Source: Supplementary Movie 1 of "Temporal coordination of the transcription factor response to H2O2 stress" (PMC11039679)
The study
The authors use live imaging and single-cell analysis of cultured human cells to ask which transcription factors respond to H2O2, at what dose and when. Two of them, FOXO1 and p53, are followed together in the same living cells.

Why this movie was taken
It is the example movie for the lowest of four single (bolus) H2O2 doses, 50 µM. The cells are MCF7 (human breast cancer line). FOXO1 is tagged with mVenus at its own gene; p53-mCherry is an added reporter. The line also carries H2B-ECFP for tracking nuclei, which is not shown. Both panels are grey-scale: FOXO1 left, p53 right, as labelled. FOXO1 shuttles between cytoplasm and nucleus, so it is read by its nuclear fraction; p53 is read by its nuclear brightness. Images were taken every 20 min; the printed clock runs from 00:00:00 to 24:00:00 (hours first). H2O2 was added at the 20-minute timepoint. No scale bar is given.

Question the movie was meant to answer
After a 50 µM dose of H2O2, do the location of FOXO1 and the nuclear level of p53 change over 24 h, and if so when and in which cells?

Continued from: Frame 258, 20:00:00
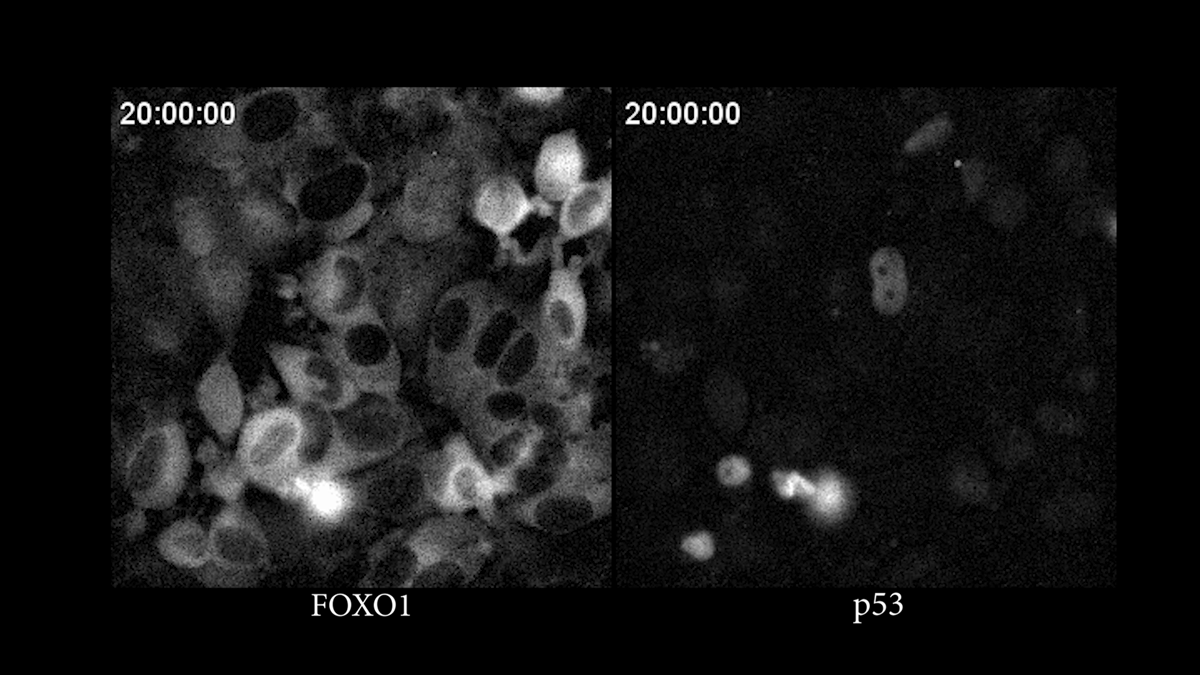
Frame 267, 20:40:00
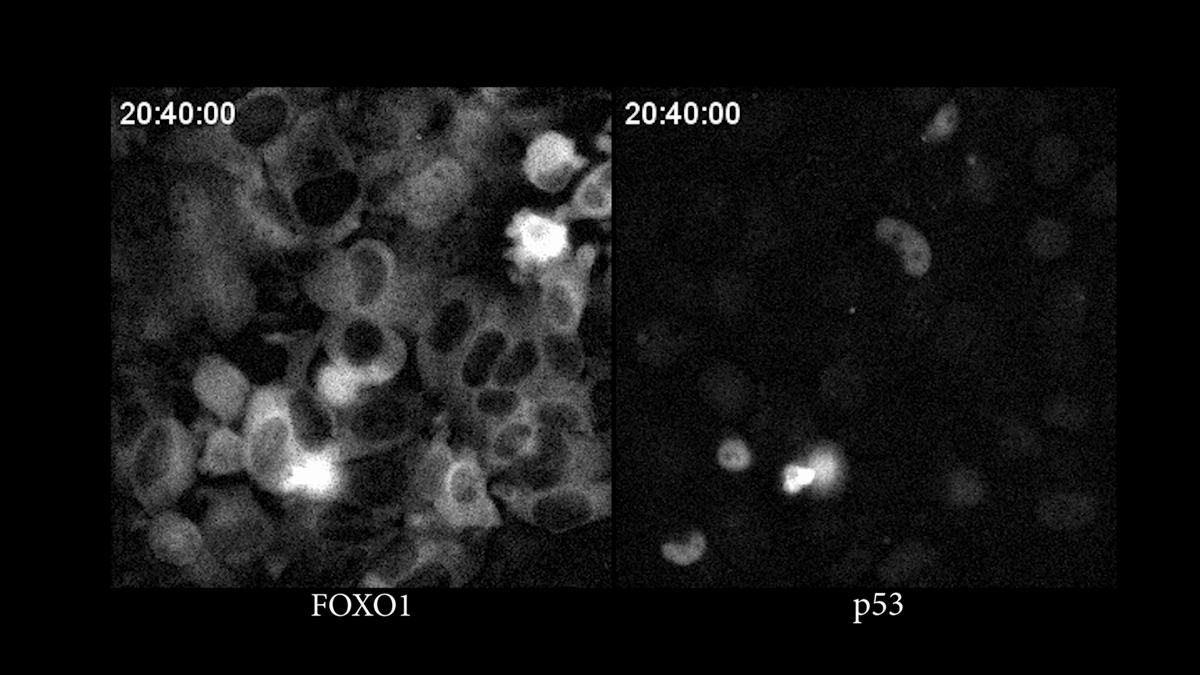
The lower-left p53-rich nucleus is changing shape without being destroyed. The small body of 20:00:00 reopens by 20:40:00 into a larger notched crescent that is somewhat dimmer, supporting the idea that compaction had concentrated existing p53. The central nucleus bends into a bean shape but stays about equally bright and keeps its nucleoli, so p53 production and loss still look balanced; FOXO1 again shows no dark counterpart there.

The left-of-centre cell with the indented nucleus rounds into a FOXO1-bright ball by 20:20:00, hiding the nucleus. Mitotic entry or contraction could explain this; its p53 stays low. At upper right, one rounded cell brightens and then becomes ragged by 20:40:00, probably through actomyosin-driven blebbing. Apoptosis is possible, but earlier re-spreading here urges caution, and its p53-channel signal is faint.

The twisted lower-central p53 body has become more compact against its round neighbour, with its fate unresolved. Elsewhere clear nuclei mostly exclude FOXO1.

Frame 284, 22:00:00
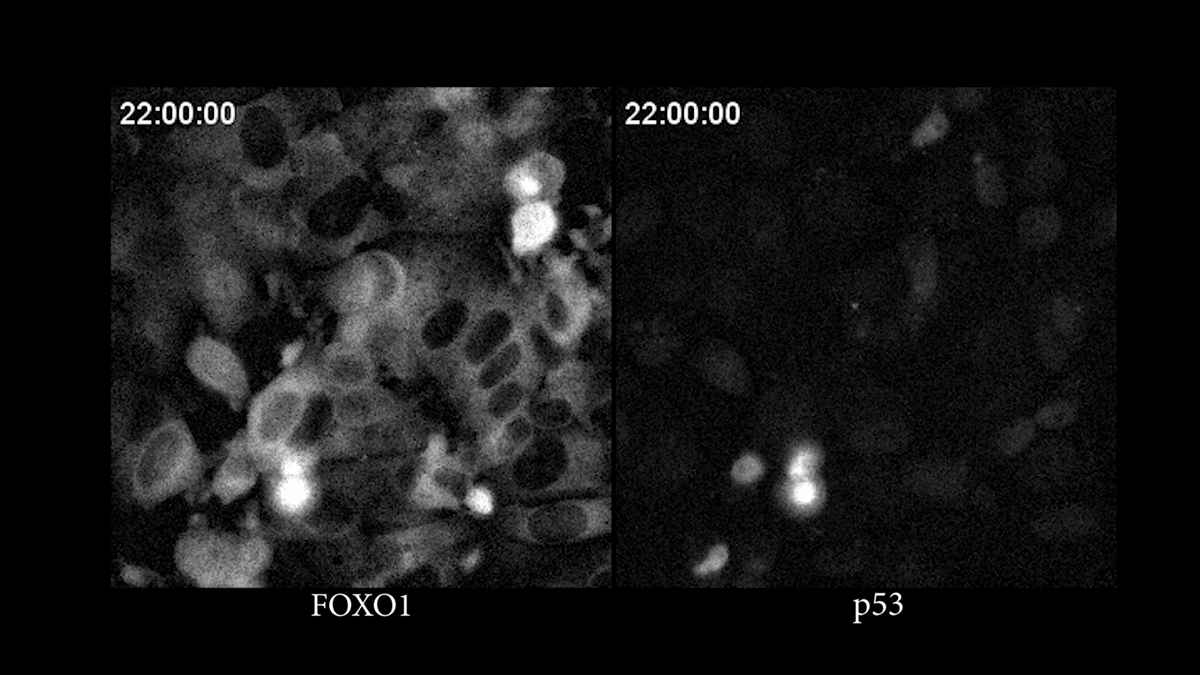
The central cell is now losing its late p53 pulse. Its nucleus was still distinct at 21:00:00, then dimmed steadily to a faint oval by 22:00:00, while nearby nuclei stayed sharply outlined by FOXO1. Focus is therefore an unlikely cause, and the balance I inferred at 20:40:00 was short-lived. MDM2-driven degradation probably now exceeds synthesis, as damage signalling weakens. FOXO1 still shows no dark counterpart, so its apparently even distribution does not follow p53 level.

The ragged upper-right cell is smooth again by 21:00:00, supporting reversible blebbing over death. The left-of-centre ball disappears, and its round-nucleus neighbour also loses its outline. By 22:00:00 two small interphase nuclei lie nearby, consistent with division or re-spreading, but I cannot trace them.

The lower-central p53-rich bodies now abut as two rounded masses, still bright in both channels. The lower-left nucleus compacts again, so its persistent p53 brightness remains partly a concentration effect. Most other readable nuclei exclude FOXO1 and remain p53-poor.

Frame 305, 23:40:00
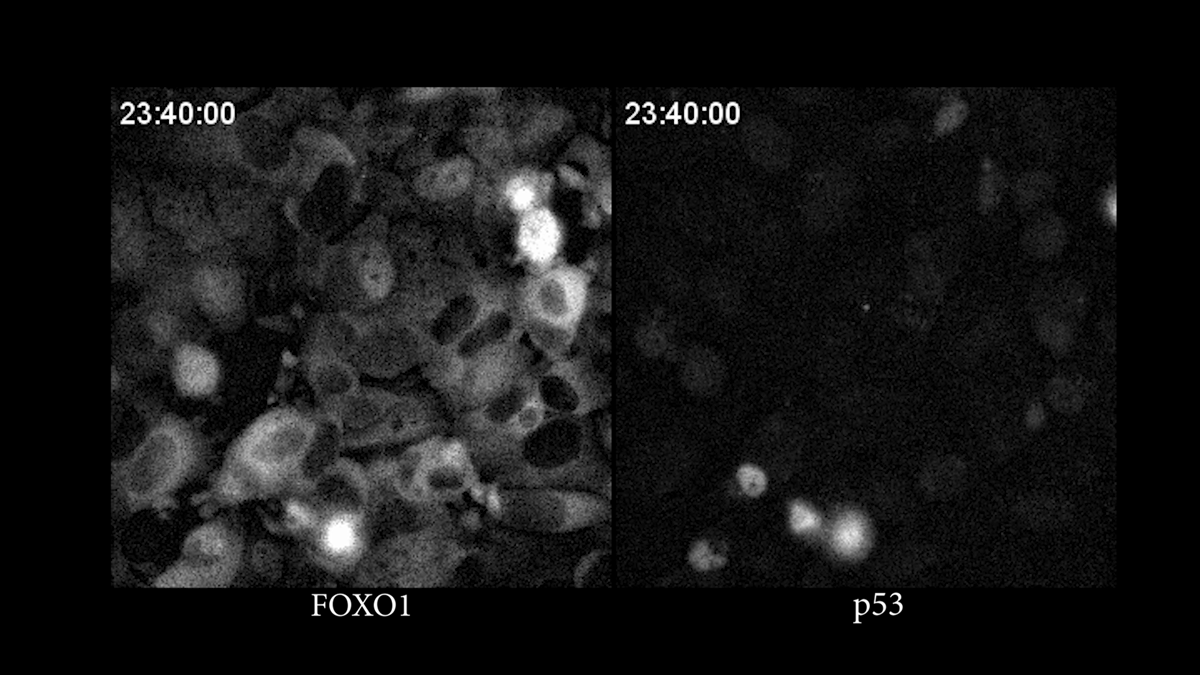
P53 has returned to low levels in most cells nearly a day after the dose. The central nucleus, the last clear riser, fades further almost to background by 23:40:00, completing its late pulse as MDM2 probably regains control. The right-edge p53-rich body re-enters still bright from 23:00:00, confirming that its earlier disappearance was movement rather than degradation.

The two lower-left nuclei keep their p53 but look ring- or C-shaped, consistent with lasting nuclear deformation. The lower-central bodies swing around each other and separate by 23:40:00; the smaller stays p53-bright while its FOXO1 has dimmed. They may be loosely attached, dying cells, but no clear break-up is visible.

FOXO1 remains mostly cytoplasmic. One nucleus in the excluding central row loses its dark outline after 23:00:00 while neighbours stay sharp, and two cells above show brighter ovals with dark spots by 23:40:00. Late nuclear entry is possible there, without a p53 rise, but overlapping or contracted cells could look similar.

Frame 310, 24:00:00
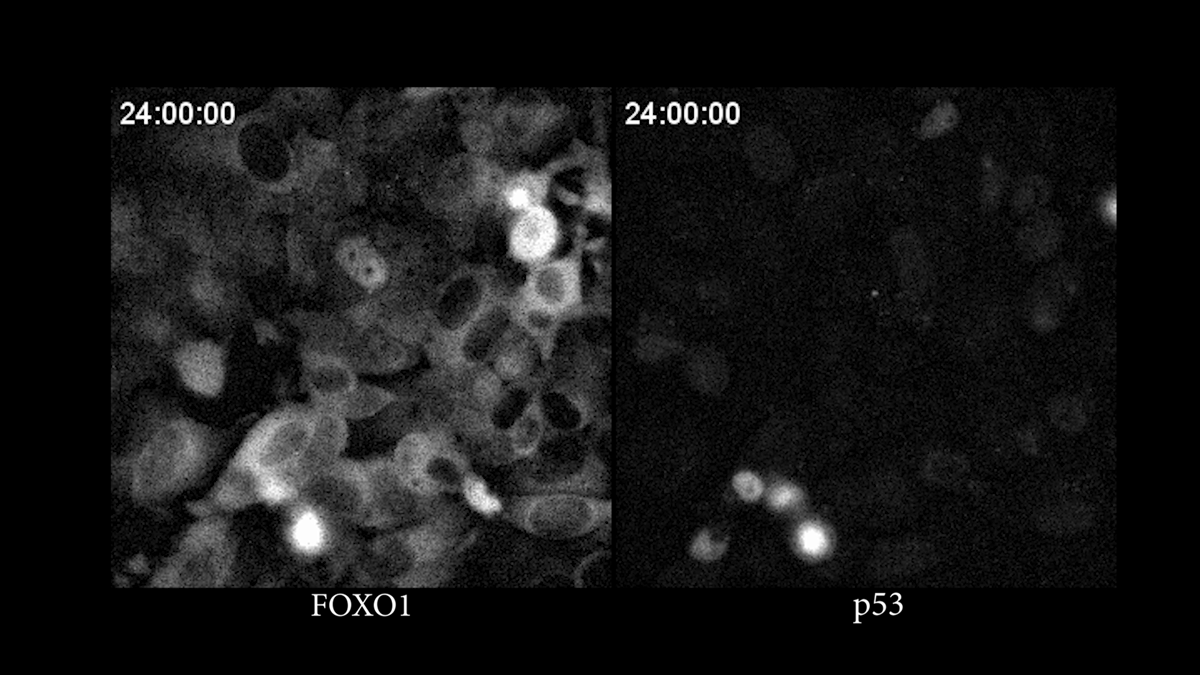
One cell now holds FOXO1 in its nucleus while its p53 stays near background, the reverse of the p53-rich, FOXO1-excluding cells seen earlier. In the upper-centre cell, the oval I flagged at 23:40:00 has brightened well above its surroundings and shows sharp dark nucleoli, supporting real nuclear FOXO1 over an overlapping cell. Weaker AKT signalling or slower export in that cell could explain it, but so late after the dose, peroxide is probably not the direct cause. The second candidate above it has lost its clear outline, so its entry remains unsupported.

The lower-central p53-rich bodies shift past nearly stationary lower-left nuclei, favouring loosely attached dead cells or debris; one of them has been present since before the dose.

Over 24 h, FOXO1 entered many nuclei briefly at 00:40:00 and was mostly cytoplasmic again by 01:00:00, with a later slow loss of exclusion in the flat central cell. p53 rose weakly across the field near 03:00:00, then pulsed in a minority at different times and usually fell again. Without untreated cells here, the late pulses cannot be assigned firmly to 50 µM peroxide.

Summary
FOXO1 and p53 respond to stress in different ways. FOXO1 already exists and shuttles: AKT signalling normally holds it in the cytoplasm, and stress signals can oppose this. p53 is made continuously and destroyed by MDM2, so it must accumulate. These mechanisms come from other work.

Before the dose, most cells excluded FOXO1 from the nucleus and had little p53. Many nuclei gained FOXO1 at 00:40:00, 20 minutes after peroxide, and most had lost it by 01:00:00. p53 then rose faintly across many nuclei, peaking near 03:00:00–03:20:00. After that, cells diverged: a central nucleus peaked near 04:40:00, others rose from about 08:00:00, and some pulsed again at intervals of four to six hours. A lower-central nucleus accumulated p53 steadily until its cell contracted at 13:20:00. A cell rounded for over six hours gave two p53-rich presumed daughters, while two others divided within about an hour of rounding. In a flat central cell, FOXO1 exclusion faded between about 11:00:00 and 15:00:00. At 24:00:00 one cell had clearly nuclear FOXO1 and low p53.

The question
FOXO1 responds early and briefly: at 00:40:00 many nuclei are even with their cytoplasm or brighter, while p53-channel detail in the same cells stays sharp, so focus does not explain it. There is no sustained, population-wide entry afterwards: most readable nuclei exclude FOXO1 at 04:20:00, 12:20:00 and 19:20:00. In the companion 100 µM movie many nuclei are FOXO1-bright from 01:20:00 to 03:00:00, and at 300 µM entry lasts, so 50 µM looks like the weak end of a graded response.

p53 changes later. A faint, wide rise peaks near 03:00:00, and stronger rises follow in a minority: a central nucleus and a lower-right pair at 04:20:00, lower-central and lower-left nuclei at 12:20:00, and a central nucleus at 19:20:00. Without untreated cells, the movie cannot exclude an effect of adding medium at 00:40:00, or spontaneous p53 pulses later.

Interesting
First, one of two probable sisters near the top peaks in p53 near 09:20:00, 14:20:00 and 19:20:00 and falls nearly to background between, while the other never fully loses it. This looks like MDM2 feedback pulsing at about five-hour intervals, with different settings in sister cells. Confidence is fairly high for the pulses, moderate for the sisterhood. Track H2B-ECFP and add a 53BP1 damage reporter with untreated cells.

Second, the flat central cell lost FOXO1 exclusion hours after the dose, and p53 then rose in first one and later probably the other of its nuclei, even though FOXO1-excluding cells elsewhere also raised p53. Slowly falling AKT activity is a guess. Confidence in the FOXO1 change is moderate, since cells may overlap. Add an AKT activity reporter and image in depth.

Third, the lower-left cell gained p53-channel signal while rounded from 01:20:00 to about 08:00:00; its presumed daughters peaked together at 13:20:00, fell by 17:00:00 and rose again, with one nucleus deformed. Prolonged mitosis may have engaged p53 through 53BP1 and USP28 [PMC4946878]. Confidence is moderate. Repeat without USP28.

